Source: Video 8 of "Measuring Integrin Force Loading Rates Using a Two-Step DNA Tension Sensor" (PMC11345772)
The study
The authors seed live NIH-3T3 mouse fibroblasts on glass sparsely coated with a DNA force probe carrying the integrin ligand cRGD. The probe's hairpin opens above 4.7 pN (Cy3B donor turns on) and its ligand strand shears off irreversibly above 47 pN (donor falls, Atto647N FRET signal turns on). Single probes are followed by TIRF microscopy.

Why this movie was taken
It is one of a set mapping detected shearing events for individual cells. Greyscale is reflection interference contrast microscopy (RICM), showing the cell's contact with the glass; donor and FRET channels were recorded in parallel but are not displayed. Each red circle marks a probe found by automated analysis to go closed, opened, then sheared, and appears at the frame of shearing. Printed labels give the frame number and running event count. Cells had spread for about 25 min before imaging; no drug treatment is mentioned. Imaging was at 0.1 Hz (10 s per frame if every acquisition is shown). Axes appear to be pixels; no scale bar or clock.

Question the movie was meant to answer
Where and when, relative to the cell, do probe-shearing events occur?

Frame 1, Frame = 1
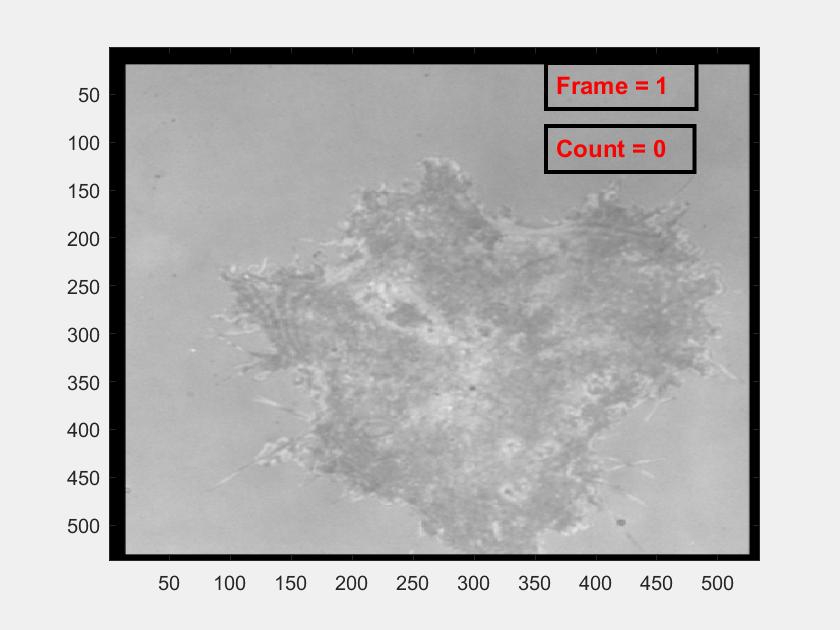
The fibroblast is already well spread and holding the glass through integrins, so the machinery that could pull on the probes is in place before any shearing has been scored (count 0). RICM darkens where membrane lies close to the glass, and this cell makes dark contact across several broad lobes, with brighter, more raised patches nearer its middle. Its margin is ruffled and concave between lobes, and thin processes, filopodia or retraction fibres, reach outward. Dark streaks in one lateral lobe may be adhesions or the actin bundles tied to them, though RICM cannot identify either.

In fibroblasts generally, integrins bind RGD outside the cell and couple through talin and vinculin to actin, which flows inward from the edge while myosin II adds tension. Here each bound cRGD carries that load into one DNA probe: its hairpin opens above 4.7 pN, and its ligand strand shears off above 47 pN. The interval between the two steps reports how quickly a single integrin's force rises.

The map will therefore show where strong pulls complete this sequence. I would guess mostly near the edge, where adhesions usually form and load. A zero count does not mean the cell is slack, because opened but unsheared probes are not shown, and earlier shearing would be missed.

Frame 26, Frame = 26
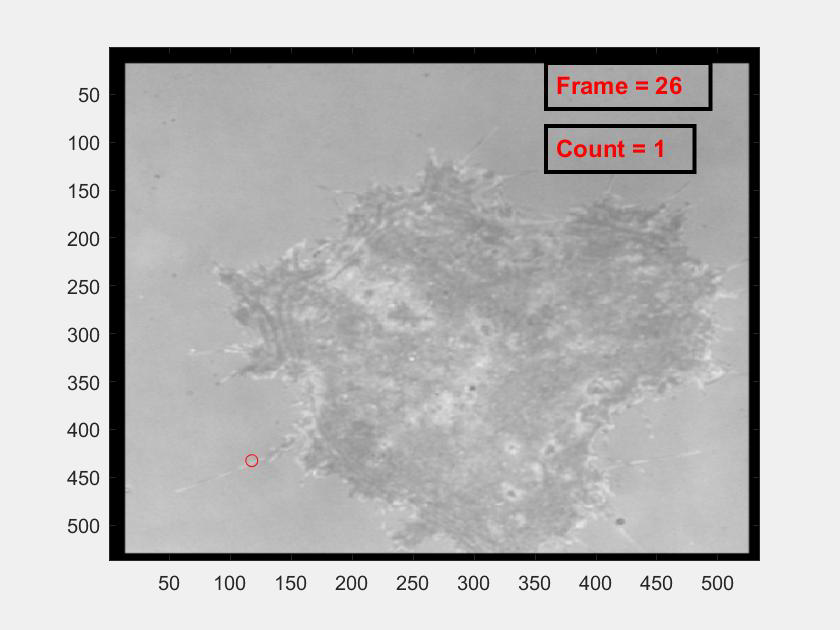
The fibroblast has now pulled one probe through the whole closed, opened, sheared sequence, on a slender process outside the main cell body. The event appears at frame 17, about 2.7 minutes in if every acquisition is shown; the count then stays at 1.

The process reverses direction around that moment. It starts as a small ruffled protrusion with a spike reaching past the probe; the spike shortens between about frames 7 and 13 while the broad part narrows. From frame 17 to 26 the tip then grows out again, roughly doubling its distance from the sheared probe in 90 seconds, even as the base draws back toward the body. The outer part therefore behaves as a filopodium, probably extended by actin assembly, while membrane nearer the body retracts. In other cells, myosin IIA at filopodium bases pulls on adhesions at the tip, but those pulls peaked near 5 pN [PMC6689027]. Passing 47 pN here probably needed a stronger source, such as actomyosin retracting the broader base.

Losing that bond did not free the process, so other attachments probably hold it. Elsewhere the cell keeps its footprint, and curved streaks in the lateral lobe look like actin bundles. One peripheral event fits my edge guess but cannot establish a pattern, especially with sparse probes.

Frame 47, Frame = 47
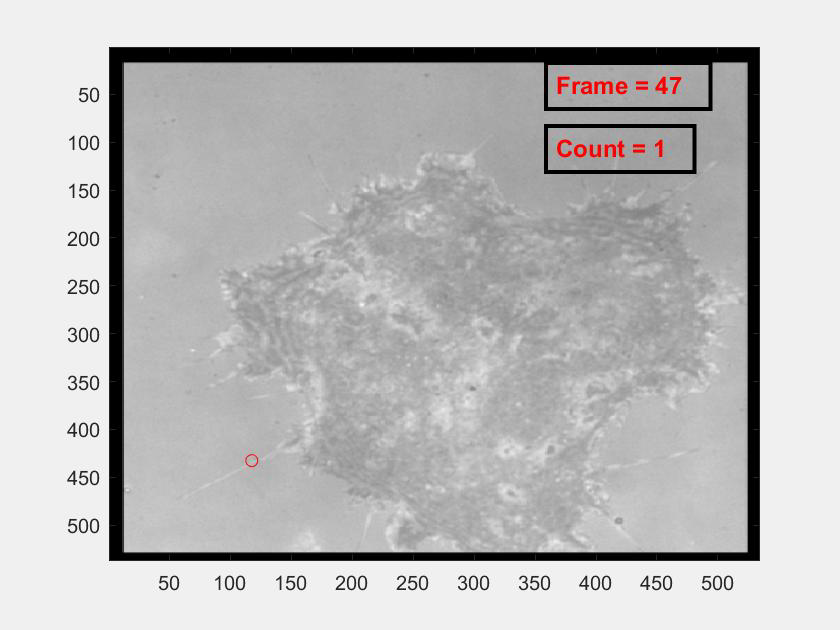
The fibroblast keeps remodelling its edge for about 3.5 more minutes (if every acquisition is shown) without completing another scored sequence; the count stays at 1. The fibre over the sheared probe stops lengthening and keeps nearly the same reach, while its outer part bends and swings by a few degrees before straightening. It has therefore changed from a growing filopodium into a long-lived one, probably held by attachments beyond the probe, although its outer end is not rigidly fixed.

Processes nearby behave differently. The lateral lobe extends a straight, filopodium-like process by about frames 33–42, which is gone by 47, when a short ruffle fills the edge near its base. Others come and go along the concave margin below. Their actin is probably turning over before their integrins build lasting load.

Dark streaks now run parallel to the edge in the upper lobes as well as the lateral one, probably contractile actin bundles or arcs. The cell is therefore unlikely to be slack: its integrins may be sharing load below 47 pN, or simply missing the sparse probes.

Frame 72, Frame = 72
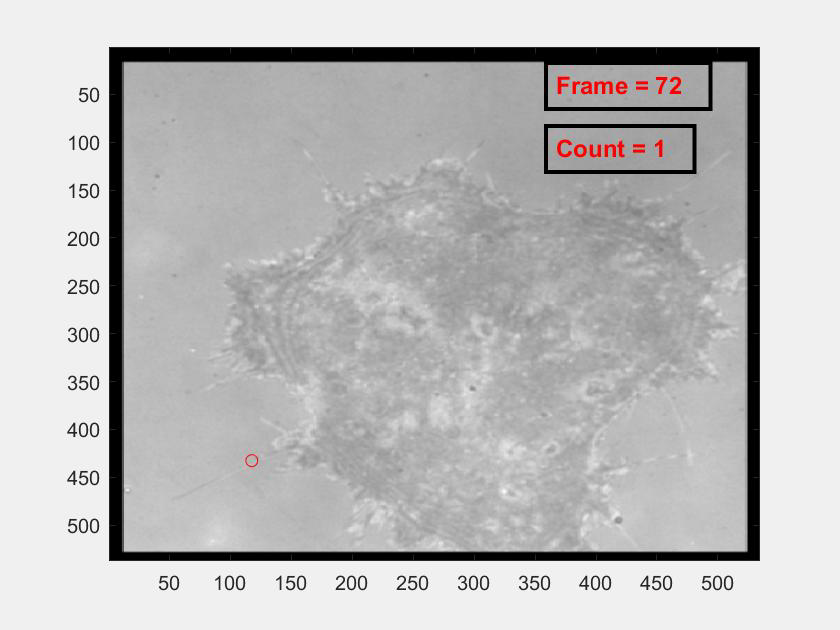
The fibroblast seems to be organising its contractile system near the edge, yet it completes no further scored shearing in about 4 minutes (if every acquisition is shown). The dark streaks in the upper lobe sharpen into long curved bands that follow the margin toward the lateral lobe. They resemble transverse actin arcs, contractile bundles that in other cells assemble from short actin bundles made at the edge. Such arcs do not end on adhesions themselves but can link to them through dorsal stress fibres [PMC3718327], so stronger arcs need not mean a 47 pN pull on any one integrin, which is one possible reason for the silence; sparse probes remain another. RICM shows neither actin nor myosin II directly.

The fibre over the sheared probe is still in place, and by frames 68–72 the margin at its base pushes out a small ruffle with a dark contact patch. Renewed protrusion there suggests local actin assembly is again outpacing retraction, perhaps using the anchored fibre as a track.

The lateral lobe again makes a long filopodium-like process, present at frame 59 and gone by 64, while curved fibres appear beside the opposite concave margin. These processes differ in lifetime, but none yields another scored event.

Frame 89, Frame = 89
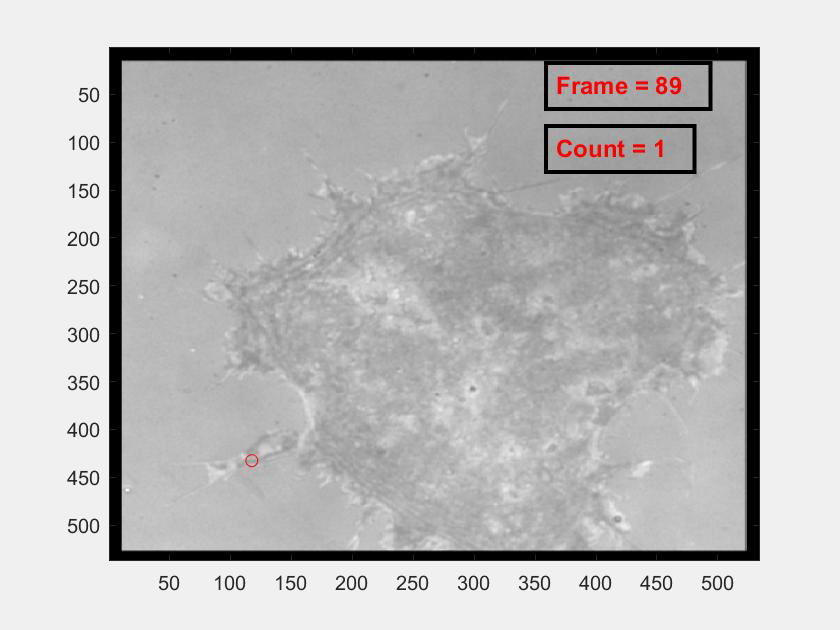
The fibroblast sends a new process out from the base of its anchored fibre. A slender spike passes the sheared-probe site by about frames 77–78, but beyond that point it leaves the fibre's line by roughly 25 degrees. By 86–89 a broad ruffled tip spans the space between spike and fibre. Actin assembly probably drives this advance. The shared base and first stretch fit the idea that the fibre guides protrusion, but the diverging spike shows it is not a strict track. Dark streaks along the shaft suggest close contact with the glass, while the brighter tip is probably raised membrane with few loaded integrins.

The count stays at 1 for nearly 3 minutes (if every acquisition is shown). The sheared probe cannot report again because its ligand strand is gone, so renewed pulling there needs another probe.

Above the process, the margin loses its small projections and becomes a smooth concave edge, as expected if contractile actin is pulling between two anchored regions. The lateral lobe's corners ruffle from about frame 77 while its arc-like bands thin but stay visible behind them, so protrusion at the edge does not require dismantling those bundles.

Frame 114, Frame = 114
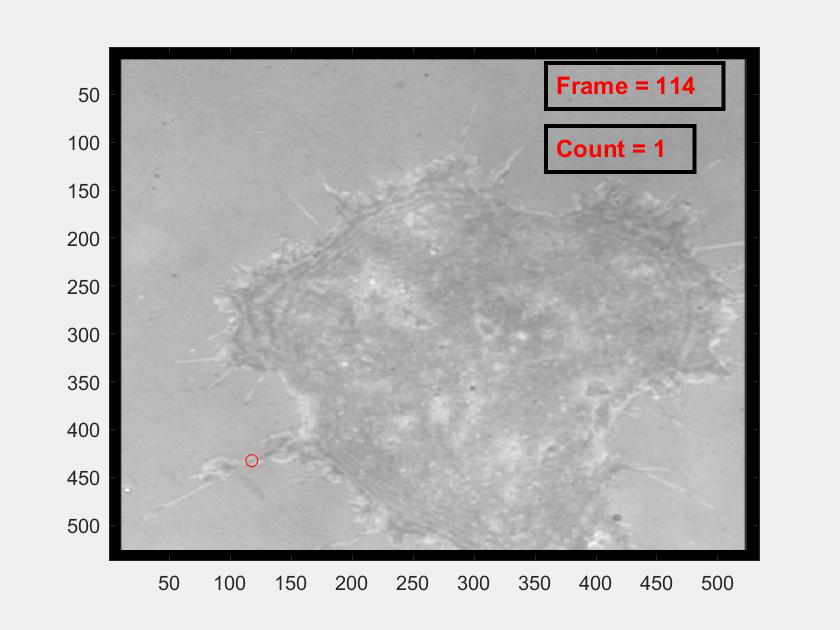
The fibroblast lengthens its anchored fibre again, still without a second scored shearing in about 4 minutes (if every acquisition is shown). Between about frames 86 and 98 the fibre's tip advances until it reaches roughly a quarter farther beyond the sheared probe, then wavers around that length, slightly longer by 114. Actin assembly at the tip is the likely cause, so the fibre remains a live filopodium rather than a passive tether.

The side spike beside it reaches its greatest length around frames 90–92, then swings down toward the fibre and largely merges with it by about 100. The broad tip behind them draws back by 101 and ruffles again by 106–114. Protrusion there therefore fluctuates, probably because new adhesions do not hold each advance. The base broadens, suggesting a firmer foothold nearer the body.

In the lateral lobe, the arc-like bands are faintest around frames 102–107, and by 110–114 bold dark bands line the edge behind fresh ruffles, while similar bands persist in the upper lobes. This fits actin assembling at the edge and condensing into contractile arcs behind it, although these frames do not track the flow itself. Without the donor channel, integrin loads below the shearing threshold remain unseen.

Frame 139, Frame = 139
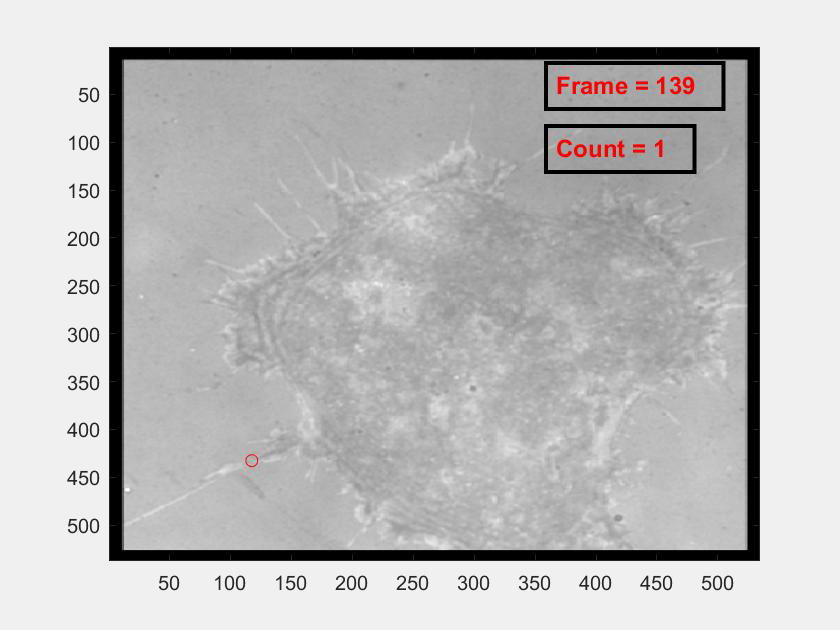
The fibroblast continues to lengthen the fibre over the sheared probe, still without a second scored shearing in about 4 minutes (if every acquisition is shown). The tip moves out steadily from about frame 118 and reaches the limit of the view by 139, while the broad ruffled tip behind it narrows into a tapered shaft. As before, actin assembly at the tip probably drives the outgrowth, and the narrowing suggests that membrane and actin nearer the body are being withdrawn at the same time.

The upper lobe also bears several long, straight filopodium-like processes by about frames 120–131, with more by 139, outside arc-like bands that persist. Along the opposite concave margin, a long process is last seen at frame 122 and is gone by 127, and a bright band already lining that edge grows brighter, suggesting membrane increasingly raised off the glass between anchored regions. The upper lobe brightens just behind its bands too, so close contact is probably being lost there. Protrusion and contraction thus continue side by side, but new filopodia need not load a probe to 47 pN, or even meet one.

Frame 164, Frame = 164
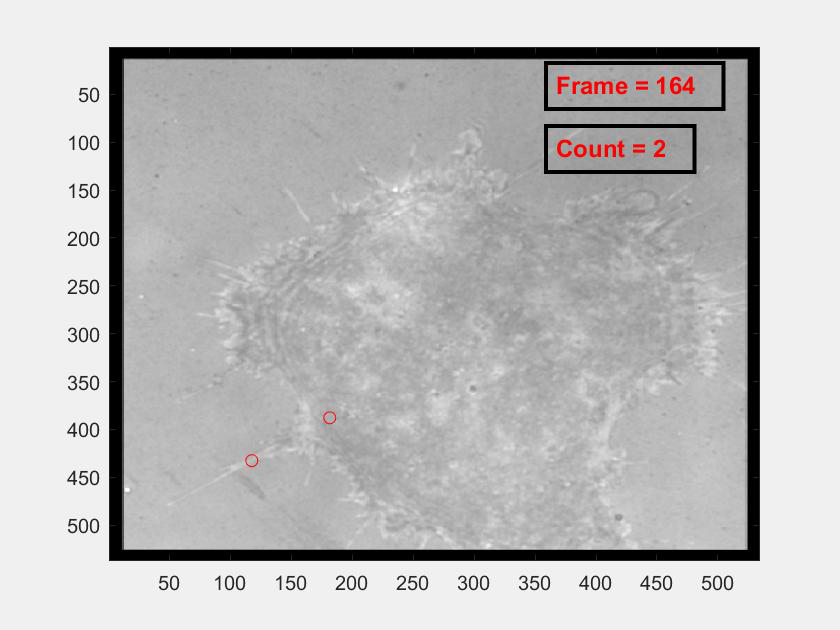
The fibroblast has completed a second scored shearing, this time under its main body. The event appears at frame 147, nearly 22 minutes after the first if every acquisition is shown. The probe lies just inside the smooth concave margin, behind its bright raised rim and near the base of the anchored fibre. In other cells, such inward-curved edges are lined by contractile actin arcs under line tension [PMC8391736], so actomyosin pulling on a nearby adhesion probably drove this integrin past 47 pN. The margin itself does not visibly retract at the event, so a local rise in load could suffice. Both events are peripheral and close together, which fits the edge guess, but two events cannot establish a hotspot.

The anchored fibre leaves the limit of the view around frame 150 and shortens steadily to 164, ending still well beyond the first sheared probe. Its recent extension was not stably held; that it turns back just after the second shearing may be coincidence.

The upper lobe sends out a process by frames 156–160 that shortens into a ruffled tip by 164. Behind that edge the lobe's underside grows markedly brighter than the bare glass while the cell centre hardly changes, so its membrane is probably lifting away locally.

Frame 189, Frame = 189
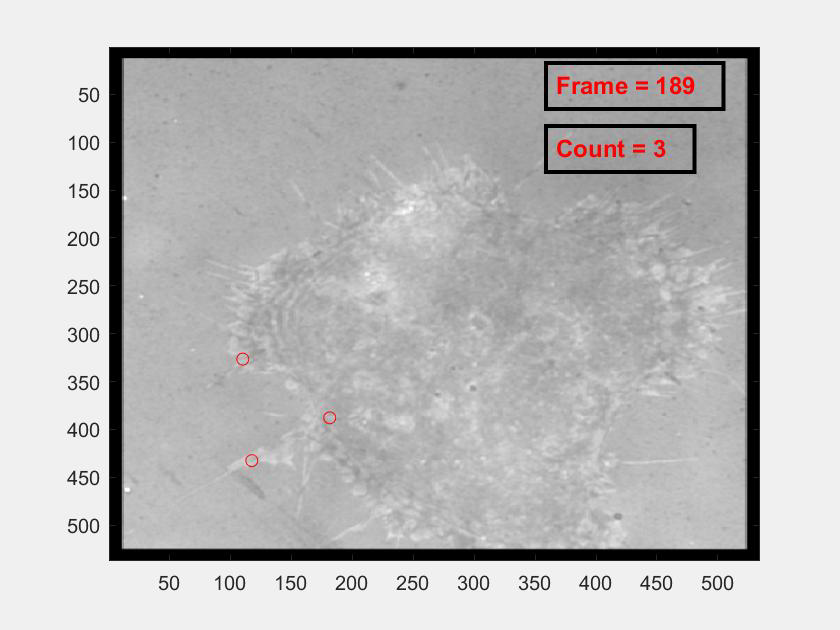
The fibroblast has now sheared a third probe, at the corner of the lateral lobe where its ruffled edge meets the concave margin. The event appears at frame 172, about 4 minutes after the second if every acquisition is shown. Beside the site, bright ruffles stand out from the edge at about frames 166–172 and withdraw by 174; a straight process then extends from there at 176–184. The integrin was thus loaded as a local protrusion was about to collapse, though the order does not prove the cause. Concentric bands stay visible just inward, so contractile arcs or inward actin flow could have supplied the pull. At least one bond in this arc-rich lobe exceeded 47 pN, but whether its earlier silence meant weaker pulls or missed probes cannot be told.

All three events are peripheral and on one flank, which strengthens the edge guess, though the opposite flank protrudes just as actively. There a filopodium-like process grows from about frame 177 and is long and straight by 185–189. The upper lobe's ruffled tip gives way to short filopodia while its underside keeps brightening, suggesting further loss of close contact. The anchored process widens again near the first sheared probe. None of these adds a scored event.

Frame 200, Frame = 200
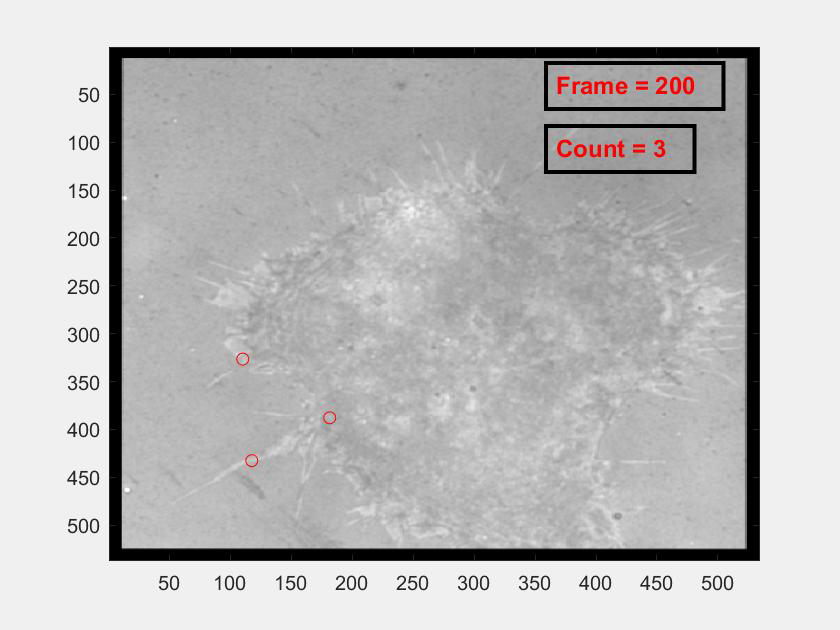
The fibroblast keeps remodelling without another scored shearing in nearly 2 minutes (if every acquisition is shown), and the count stays at 3. The anchored process is folded and ruffled between its base and the first sheared probe at frames 191–193, then slims from about frame 195 into a straight, tapered fibre. Its broad membrane has probably drawn back again while the outer fibre stays held. The lateral lobe's concentric bands grow faint by frames 197–199 as its outer corner pushes out a broad, bright tip; its bundles may be reorganising, though raised membrane could simply hide them. A thin process also leaves the corner near the third sheared probe, and the opposite flank's filopodium is shorter by frame 200.

The upper lobe ends with its underside brighter than bare glass where it began darker, so it has probably lost close contact there while still bearing filopodia at its edge. An integrin on raised membrane cannot load a probe, which may help explain why this lobe scores nothing.

Across about 33 minutes, the three scored events lie at or near one flank's edge, two of them late. That favours peripheral loading, but three events on sparse probes cannot show whether flank or time matters.

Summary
The fibroblast pulls on glass-bound cRGD through integrins, probably using inward-flowing actin and myosin II. Each bound probe can register one integrin's load passing 4.7 and then 47 pN. Over about 33 minutes (if every acquisition is shown), the cell kept its spread shape while its edges protruded and retracted, and it completed three scored shearings. The first (frame 17, about 2.7 minutes) lay on a slender process whose base was narrowing; its tip then grew out as a filopodium, doubling its reach beyond the probe by frame 26. No event followed for nearly 22 minutes, although arc-like bands, probably contractile actin, lined the lobes. The fibre lengthened again at frames 86–98 and 118–139, then shortened from about 150 to 164. The second event (frame 147, about 24 minutes) came just inside a concave margin, and the third (frame 172, about 28 minutes) at the lateral lobe's corner. Meanwhile the upper lobe's underside changed from darker to brighter than bare glass, probably losing close contact, and the anchored fibre remained at frame 200.

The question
The movie answers this partly. Frames 17, 147 and 172 first show the three shearings: on a peripheral process, just inside the margin, and at a lobe corner. None is beneath the cell centre, and all are on one flank. This favours shearing at or near the edge, where fibroblast adhesions usually form and load. One event is early and two are late, with no single shared edge behaviour: the process was turning from shortening to growth at the first, the margin was steady at the second, and a neighbouring ruffle withdrew just after the third. Three events on sparse probes cannot establish a flank preference or a time trend; other cells in the set scored from 4 to 33 events in longer movies. The study's median loading rate was 1.3 pN per second [PMC11950791], which would take about half a minute between the two thresholds, but without the donor and FRET channels the rates here, unsheared probes and probe density remain unseen. Sequences faster than one 10-second frame would be missed.

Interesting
First, the fibre outlasted shearing of one of its probes, lengthened repeatedly, and membrane later advanced from its base. Its remaining attachments probably share load. Persistence and regrowth are clear; guidance of protrusion is a low-confidence inference, because a new spike first diverged from the fibre and later swung in to merge with it. Imaging labelled paxillin and actin, then cutting the fibre by laser, would test whether protrusion follows it.

Second, the upper lobe gradually brightened beneath, most clearly after about frame 115, while its edge kept making filopodia. The cell centre changed little, so a uniform focus drift is unlikely, and local lifting of the membrane is a moderate-confidence reading. Multi-wavelength interference imaging would measure the gap, and a denser probe coat would show whether pulling there stops.

Third, the two later events flank the same concave margin, near its ends, where tension between anchored regions may concentrate. Confidence is low with two events. Cells on concave micropatterns with denser probes, with and without myosin inhibition, would test whether shearing clusters there.

